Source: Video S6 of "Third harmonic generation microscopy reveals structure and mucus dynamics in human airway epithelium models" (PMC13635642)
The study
The authors use label-free third harmonic generation (THG) microscopy, excited at 1,300 nm, to image the mucus over human bronchial epithelium grown at an air-liquid interface (MucilAir, primary donor cells) and follow mucociliary transport.

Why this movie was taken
It is part of a benchmark against fluorescent bead tracking, comparing mucus before and long after beads are added. Left (a): before bead application. Right (b): about 20 h after a small volume of 1 µm fluorescent beads in PBS was placed on the apical surface. Each frame is a maximum intensity projection of a z-stack (3 µm steps). Grey is signal from optical interfaces such as mucus material and debris; whether bead fluorescence is merged into the grey in (b) is not stated. Magenta circles and coloured lines appear to be TrackMate spots and tracks, some made manually. Each panel has its own clock in minutes, starting at 0.0; the last frame reads about 18.9 (a, partly obscured) and 23.7 (b), so the panels do not share a time step. Scale bar length not stated.

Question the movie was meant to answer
How does material in the mucus move before bead application and about 20 h after it, in direction and in coordination?

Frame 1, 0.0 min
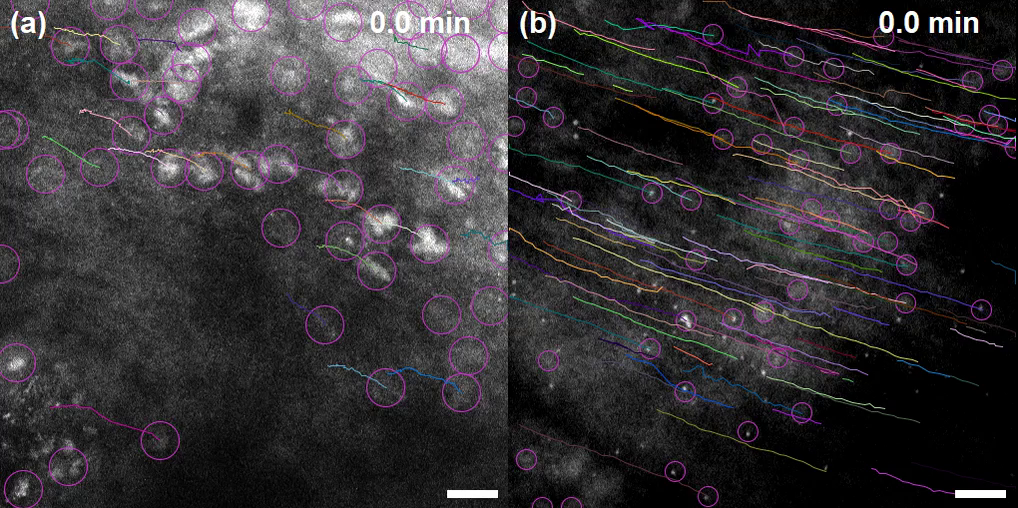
This is a human bronchial epithelium at an air-liquid interface, seen through the mucus it carries. In such cultures, secretory cells release gel-forming mucins (mainly MUC5AC and MUC5B), while ciliated cells, anchored among basal cells, beat several times per second in a thin periciliary fluid. Their tips push the gel above, and if neighbouring cells share a beat orientation, the mucus travels as a sheet. Neither cells nor cilia are resolved here; material in the mucus acts as the tracer for their combined work.

Before beads, the mucus is heterogeneous: dense clumps, perhaps condensed mucin with shed cell debris, sit in and beside a diffuse haze, next to a region poor in signal. About 20 h after beads in PBS, the layer holds many small puncta, possibly beads, among fainter cloudy patches.

The tracks, drawn in advance, already suggest a shared transport axis within each panel. They are short and somewhat wavy before beads, and long and nearly parallel afterwards, as expected if one ciliary field drives a cohesive layer. Most circled particles before beads sit at one end of their track, hinting at the direction of travel, but only later frames can confirm it. Track length cannot yet be read as speed, because the panels have different time steps.

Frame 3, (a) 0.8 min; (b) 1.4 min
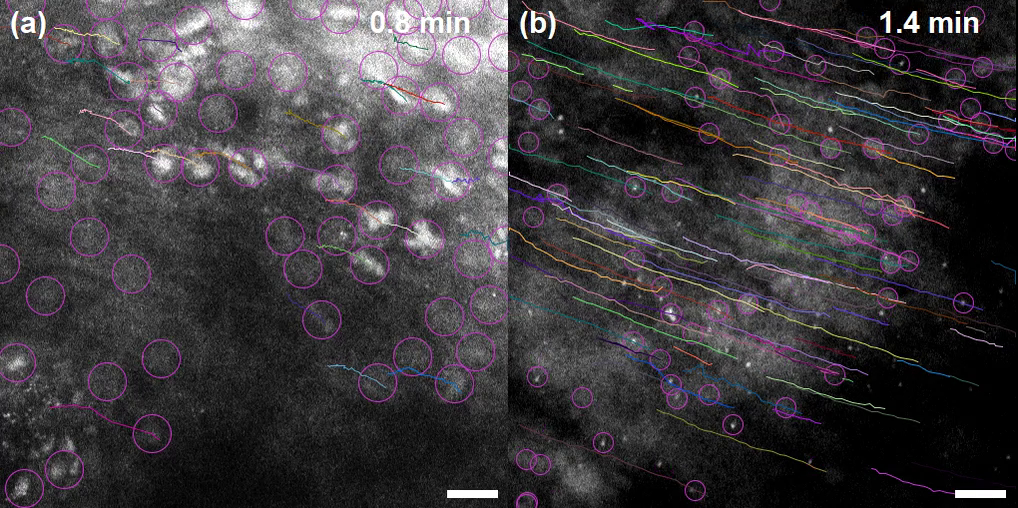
The mucus is being carried in one direction in both conditions, settling the direction the tracks hinted at: circled material has moved from its starting end along its track. Before beads, most clumps keep their shapes and spacing as they shift slightly, as expected if they are embedded in a cohesive gel rather than drifting separately. A granular patch and neighbouring clumps that have no tracks barely move. They may adhere to the epithelium or lie over cells that drive transport poorly; this movie cannot separate these.

After about 20 h with beads, widely separated puncta advance in nearly parallel steps of similar length, and the cloudy patch appears to move with them. This suggests that the puncta ride within the mucus, driven by cilia that are probably aligned across the field.

If the scale bars match, transport is of similar order in both, perhaps somewhat faster after beads. The different time steps have been allowed for, but one short interval is weak evidence.

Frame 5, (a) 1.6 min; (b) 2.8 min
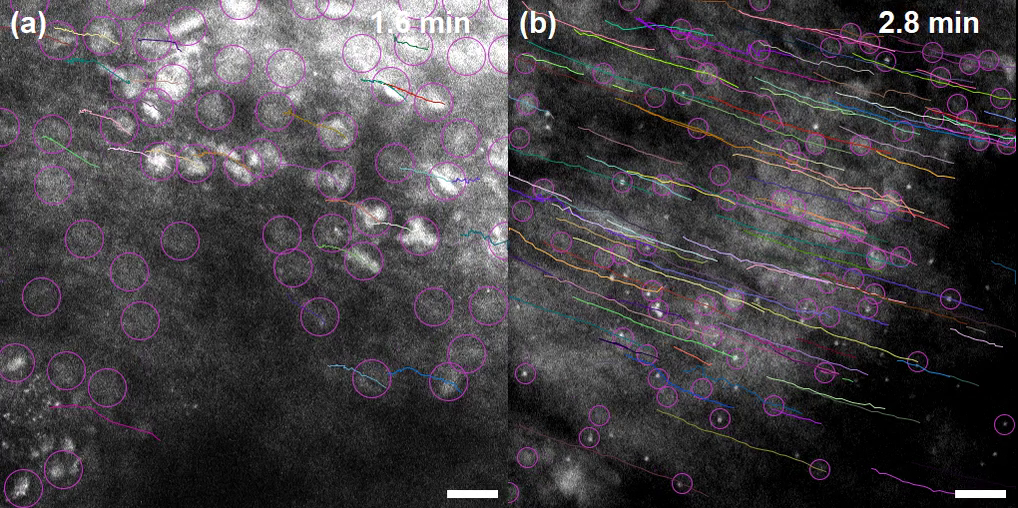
The ciliated cells keep carrying the mucus in the same general direction in both conditions, but the advance is already easing: over this interval it is roughly a tenth slower before beads and a sixth slower afterwards than in the first minute or so. Before beads, the sideways part of the motion also shrinks. At the several beats per second known for airway cilia, this interval averages hundreds of strokes, so the easing reflects a falling net push or rising resistance, not single beats.

About 20 h after beads, close pairs and clusters of puncta keep their spacing, uncircled puncta advance with circled ones, and a hazy mucus patch travels alongside while growing brighter. This strengthens the reading that puncta ride in a cohesive layer. Before beads, widely spaced clumps again shift together with little change in shape, while the granular patch and nearby clumps stay almost still. Since depth is projected, that patch might lie beneath the moving gel, perhaps attached to the epithelium.

If the scale bars match, transport remains about 1.4 times faster after beads.

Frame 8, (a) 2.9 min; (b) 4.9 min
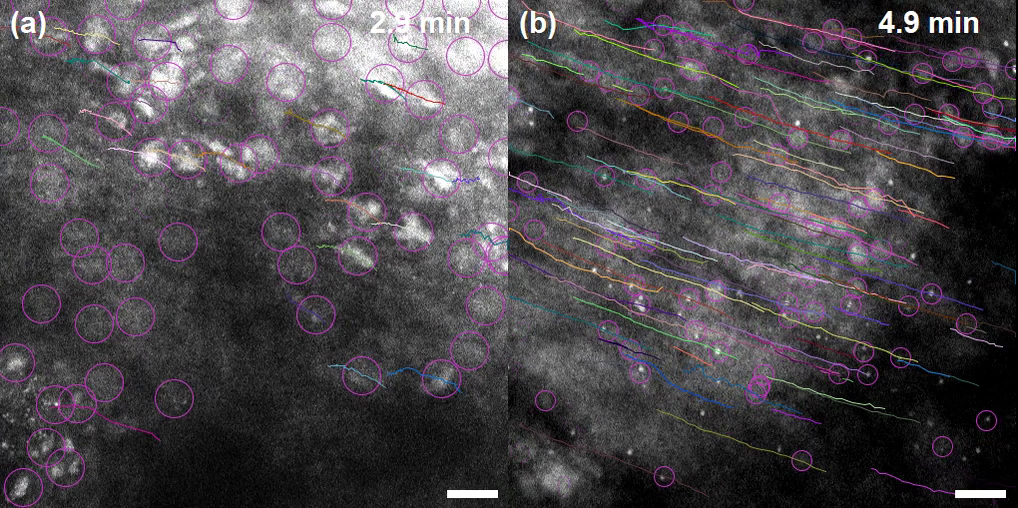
The mucus is still slowing gently in both conditions while keeping its general direction, and the two fields now differ clearly in coordination. About 20 h after beads, puncta far apart, and the brighter patches of mucus between them, cover almost the same distance, and clustered puncta keep their arrangement. Such equal motion, with little internal shearing, fits an elastic mucin gel that averages the push of many ciliated cells. The haze has roughly doubled in brightness since the start, even in patches followed as they travel, so this is not only new mucus arriving. The layer may be thickening, or shifting within the imaged depth.

Before beads, transport is less even: the lower pair of circled features goes slightly farther than the clumps in the central row, mucus in the densest haze goes clearly less far, and the granular patch remains essentially in place. The gel may be anchored or weakly driven locally, or the still material may lie at another depth.

If the scale bars match, typical rates remain about 1.4 times higher after beads. Different fields, or changed mucus hydration, could explain this; the movie cannot assign it to the beads.

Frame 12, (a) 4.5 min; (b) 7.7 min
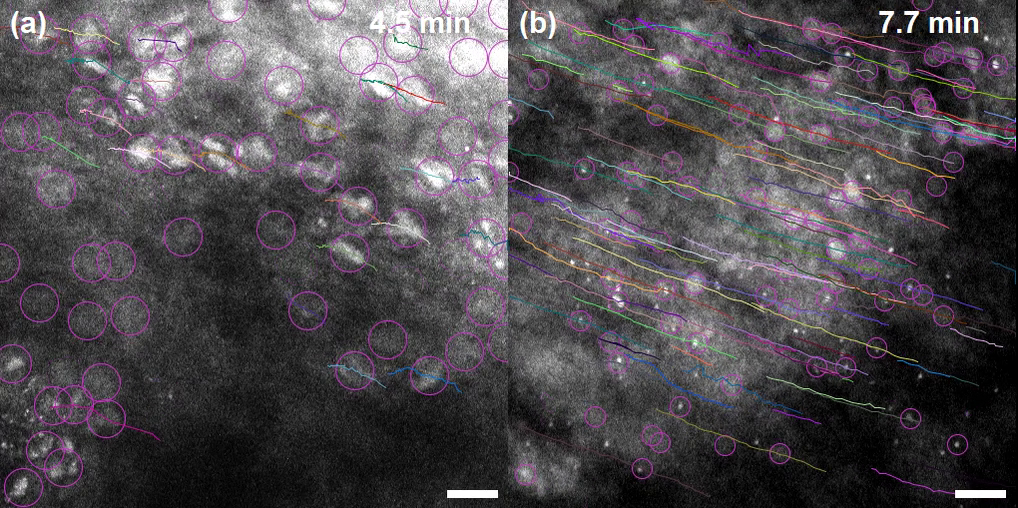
The mucus keeps losing a little speed in both conditions, with no pause, reversal or swirl. Before beads its path is also slowly turning, as the sideways part of the drift falls faster than the forward part. Because the clumps turn together while the granular patch stays almost put, the change belongs to the mucus rather than to a shift of the culture.

About 20 h after beads, the early slowing is levelling off. Puncta, brighter mucus patches and the hazy patch at the trailing edge again move by nearly the same amount. Minutes of motion with so little shear suggest that the gel remains elastic, smoothing out differences between individual ciliated cells.

Before beads, the main chain of clumps keeps its spacing and shapes, so much of this mucus is also cohesive. The lower region stays slightly ahead of it, the densest haze lags at about half its rate, and one faint feature heading for the granular patch runs well ahead. Graded ciliary drive or layers at different depths would fit.

If the scale bars match, typical transport is about 1.5 times faster after beads; the cause is still open.

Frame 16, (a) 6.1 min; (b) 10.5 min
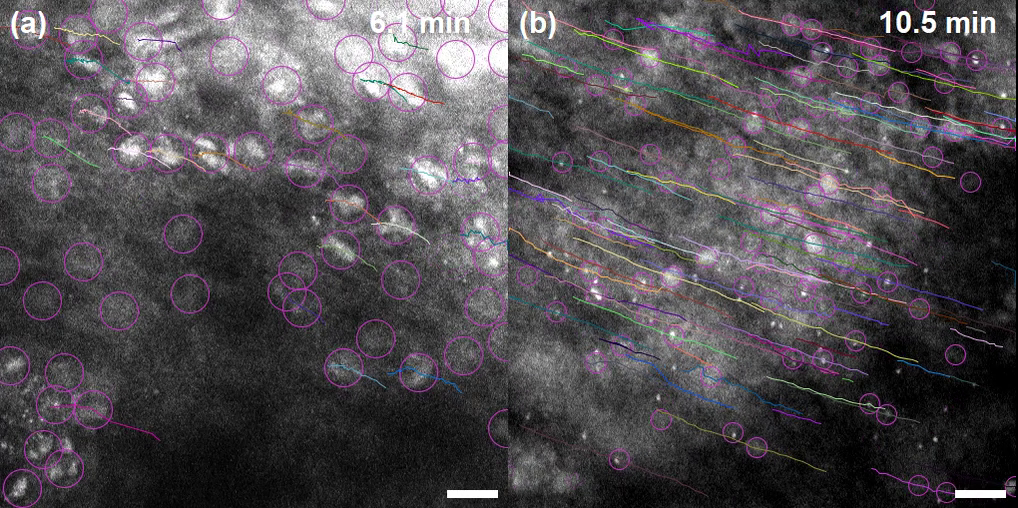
The two layers now part ways: after beads the slowing has stopped and the sheet holds its pace, while before beads the mucus goes on losing speed and turning away from its earlier sideways drift. About 20 h after beads, puncta in the signal-poor zone behind the haze advance as far as those inside it. That zone is therefore probably not empty: transparent gel with few optical interfaces may link it to the visible mucus, although fluid swept along by the same cilia could also carry puncta. Displacements across this field differ only slightly.

Before beads, mucus within the densest haze advances only about half as far as the clumps beyond its border, so the layer is sheared. Thicker mucus, weaker local drive or a difference in depth could cause it. The fast, faint feature noted earlier has reached the edge of the nearly still granular patch, still moving about twice as fast as the central row and with no sign of catching. Stalling there would suggest a shared layer with local anchoring, whereas passing across would favour separate depths.

If the scale bars match, typical transport is now about 1.7 times faster after beads.

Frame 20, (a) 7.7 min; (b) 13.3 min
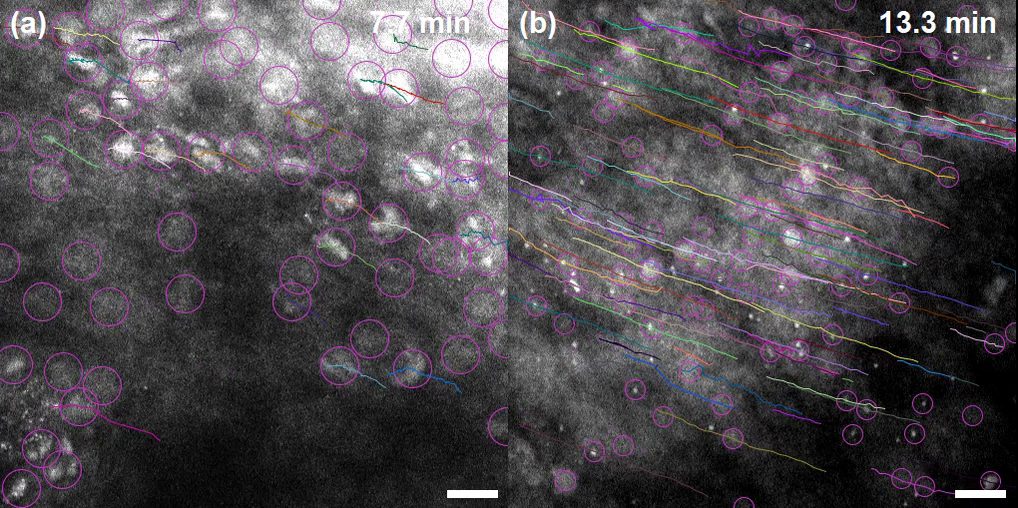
Ciliated cells are feeding fresh material into the field after about 20 h with beads: a hazy mucus patch, a compact bright clump and a few additional puncta enter the signal-poor zone behind the main haze and join the common drift. This supports the earlier suggestion that this zone carries transported mucus, or at least fluid, and implies that coordinated drive extends upstream of the field. Established puncta and brighter patches again move nearly equally, so the layer shows little internal shear.

Before beads, the mucus has slowed to about half its starting rate. The fast faint feature has crossed the margin of the granular patch without stopping, slowing only about as much as the rest, while the puncta there barely move. Moving and still material thus occupy the same place in projection, which favours separate depths, although a compliant, locally anchored gel could still let it pass. Mucus in the densest haze again lags behind that at its border.

If the scale bars match, transport after beads is now about twice as fast, because the mucus before beads has slowed.

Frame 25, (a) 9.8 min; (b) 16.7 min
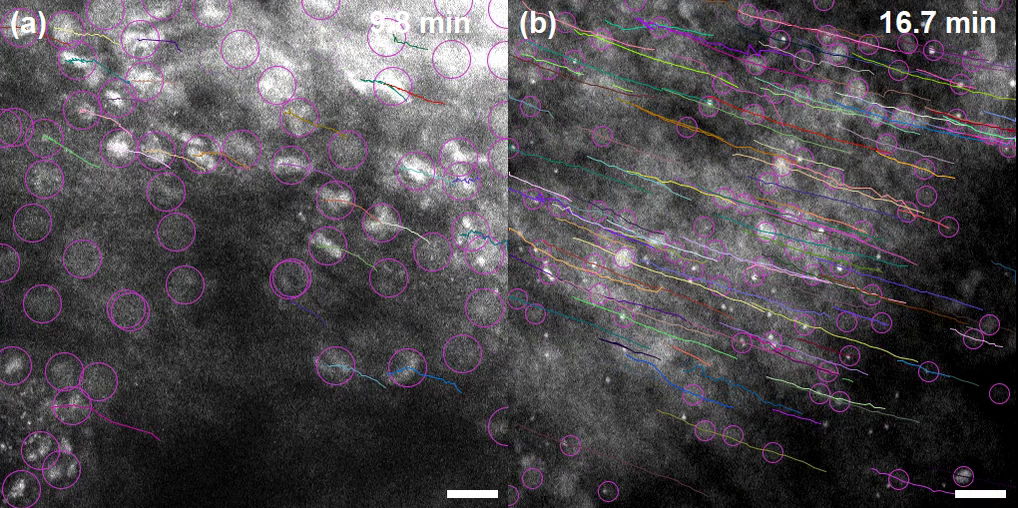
The mucus before beads continues its decline, while the layer about 20 h after beads keeps nearly its earlier pace. Before beads, the typical rate falls by a further quarter, to about a third of the starting value, and the sideways drift has almost gone. Central row, lower pair and even the dense haze now creep at more similar rates, so the internal shear is smaller. A gradual, field-wide loss of speed argues against a sudden snag at one point; weaker ciliary drive, drying mucus or growing resistance downstream could each do this, and cilia are not resolved. The faint feature above the granular patch slows with the rest, so its slowing is not specific evidence for anchoring there.

After beads, two widely separated bright clumps keep their spacing almost exactly, and puncta across the field advance nearly equally, still fitting an elastic sheet. One part of the haze is fading as it travels, starting a dark gap. If the scale bars match, transport there is now about 2.7 times faster, mostly because the mucus before beads slowed.

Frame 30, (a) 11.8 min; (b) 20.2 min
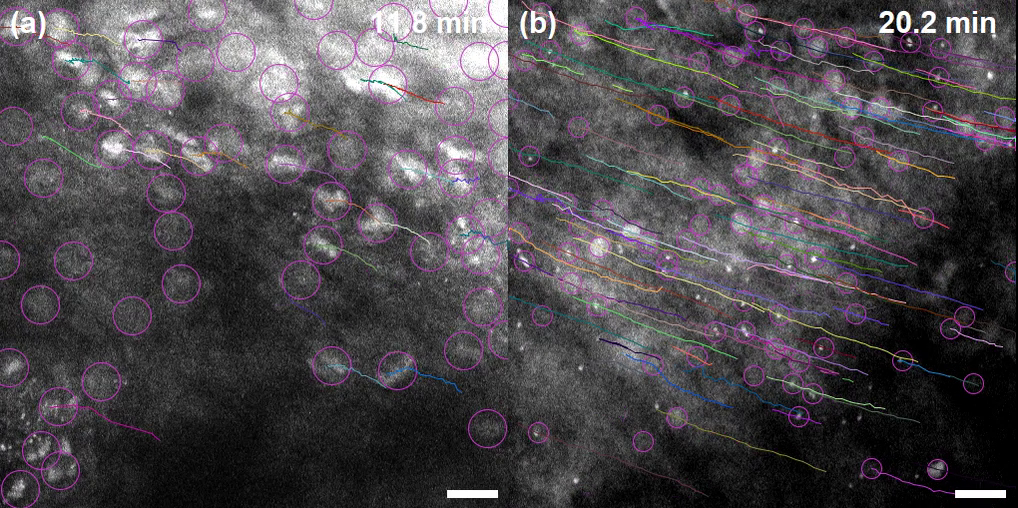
The mucus before beads reaches its slowest point, near 11 min, at roughly a quarter of its starting rate, and now moves straight along one axis with no sideways drift. Clumps in the central row keep their spacing, and both members of the lower pair creep forward by similar amounts, so this part of the gel still holds together. Unevenness remains: the densest haze moves least and the lower region most, as graded ciliary drive or sliding at different depths would allow. The faint feature over the granular patch has become too dim to time reliably.

About 20 h after beads, widely separated puncta and mucus clumps still advance together at nearly the earlier pace, but those near one lateral margin lag about a tenth behind those near the other, perhaps gentle shear or graded drive. The dark gap in the haze deepens as it travels, while puncta on either side keep their spacing. The sheet is therefore not being torn open there; the mucus may be thinning locally or leaving the imaged depth.

If the scale bars match, transport is about threefold faster than before beads.

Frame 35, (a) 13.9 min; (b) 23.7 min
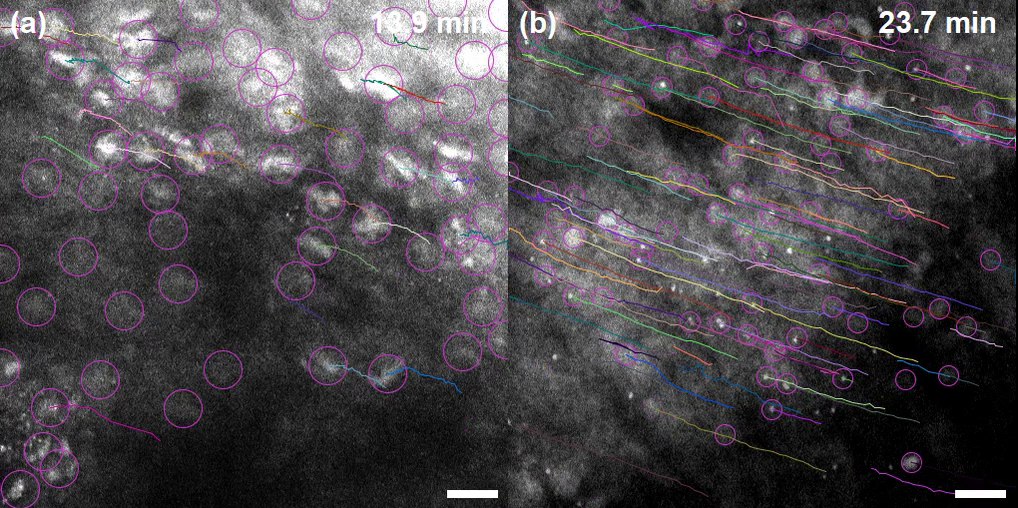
The mucus before beads has stopped slowing and picks up slightly, to about a third of its starting rate, so whatever had been holding it back is not tightening further. Its path has settled: central clumps and the lower pair advance almost straight, with the sideways component of their earliest motion gone. The turn took most of the recording and was shared across the field, so a slow change in the net pull on a connected gel is likelier than a local snag; reorientation of the ciliary beat cannot be excluded. The lower pair moves forward with no clear convergence, and the granular patch is still almost motionless.

About 20 h after beads, the ciliated cells keep the layer moving, only slightly slower than before. Distant puncta, bright clumps and the dark gap within the haze travel together, with a small gradient in speed across the field, as expected of a cohesive gel. The gap keeps its low signal as it moves, so it belongs to the mucus rather than to a fixed spot on the epithelium. If the scale bars match, transport there remains about 2.5 times faster.

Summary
In this human bronchial culture, secretory cells supply mucins and ciliated cells beneath, unresolved here, are known to push the resulting gel. Material in the mucus reports the net result. Before beads, clumps moved together but lost speed gradually from the start: to about half the initial rate by 7.7 min, a third by 9.8 min and a quarter near 11 min, with a slight recovery by 13.9 min. Over the same time the shared direction turned by about 35°. A granular patch stayed nearly still throughout. The last clock, though partly obscured, reads 13.9 min.

About 20 h after beads, puncta and mucus patches moved nearly in parallel throughout. They lost about a third of their initial speed in the first 5 min, then held an almost steady pace to 23.7 min, with fresh mucus entering by 13.3 min. If the scale bars match, this layer was about 1.4 times faster early and 2.5 to 3.3 times faster late, mainly because the mucus before beads slowed. A cohesive gel driven by aligned cilia is the likeliest explanation.

Both layers are sluggish. After beads, puncta advance only two to four of their own widths per minute; if they are the 1 µm beads, that is a few micrometres per minute, far below the roughly 200 µm per second reported at the edge of air-liquid interface chambers (PMC5799192).

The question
The movie answers direction clearly, coordination partly and the effect of beads not at all. Before beads, transport is unidirectional at any moment, but uneven and changing: the frames at 0.0, 1.6 and 6.1 min show the shared advance, the lagging dense haze and the nearly still patch, and those at 7.7, 9.8 and 13.9 min the slowing and the turned path. About 20 h after beads, puncta far apart advance together at 2.8, 10.5, 16.7 and 23.7 min, with only about a tenth difference in speed across the field late on. With one field per condition, an unstated scale and no confirmed shared location, the difference cannot be assigned to the beads, the added PBS or the elapsed time.

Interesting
1. The mucus before beads slows and turns smoothly and together. The change is clear, its cause unknown: weaker beating, drying or downstream resistance could do it. The still patch argues against stage drift. In another movie of this study (Video S5), one field speeds up during recording, so slowing is not inevitable under this imaging. Fast imaging of cilia alongside mucus, with humidity and temperature controlled, would separate the causes.

2. A faint feature crosses the almost motionless granular patch, ahead of the central row. This suggests mucus sliding above material attached to the epithelium, with moderate confidence because depth is projected. The study's own description of Video S1 reports a gradient in speed with depth; a patch lacking ciliated cells is another possibility, since beads stay immobile over such areas in washed cultures (PMC5799192). The original z-stacks, with a membrane or cell-debris stain, would test it.

3. After beads, the haze roughly doubles in brightness over the first 10 min even within travelling patches, and later a dark gap opens in it while puncta on either side keep their spacing. Mucus visible by its interfaces may thus change in thickness or depth without the sheet stretching. Brightening also accompanies accelerating transport in Video S5, so it does not by itself track speed. Labelling MUC5AC and MUC5B and viewing the layer in cross-section would show what changes, and whether puncta in signal-poor zones, which travel as fast as those in haze, sit in gel or fluid.

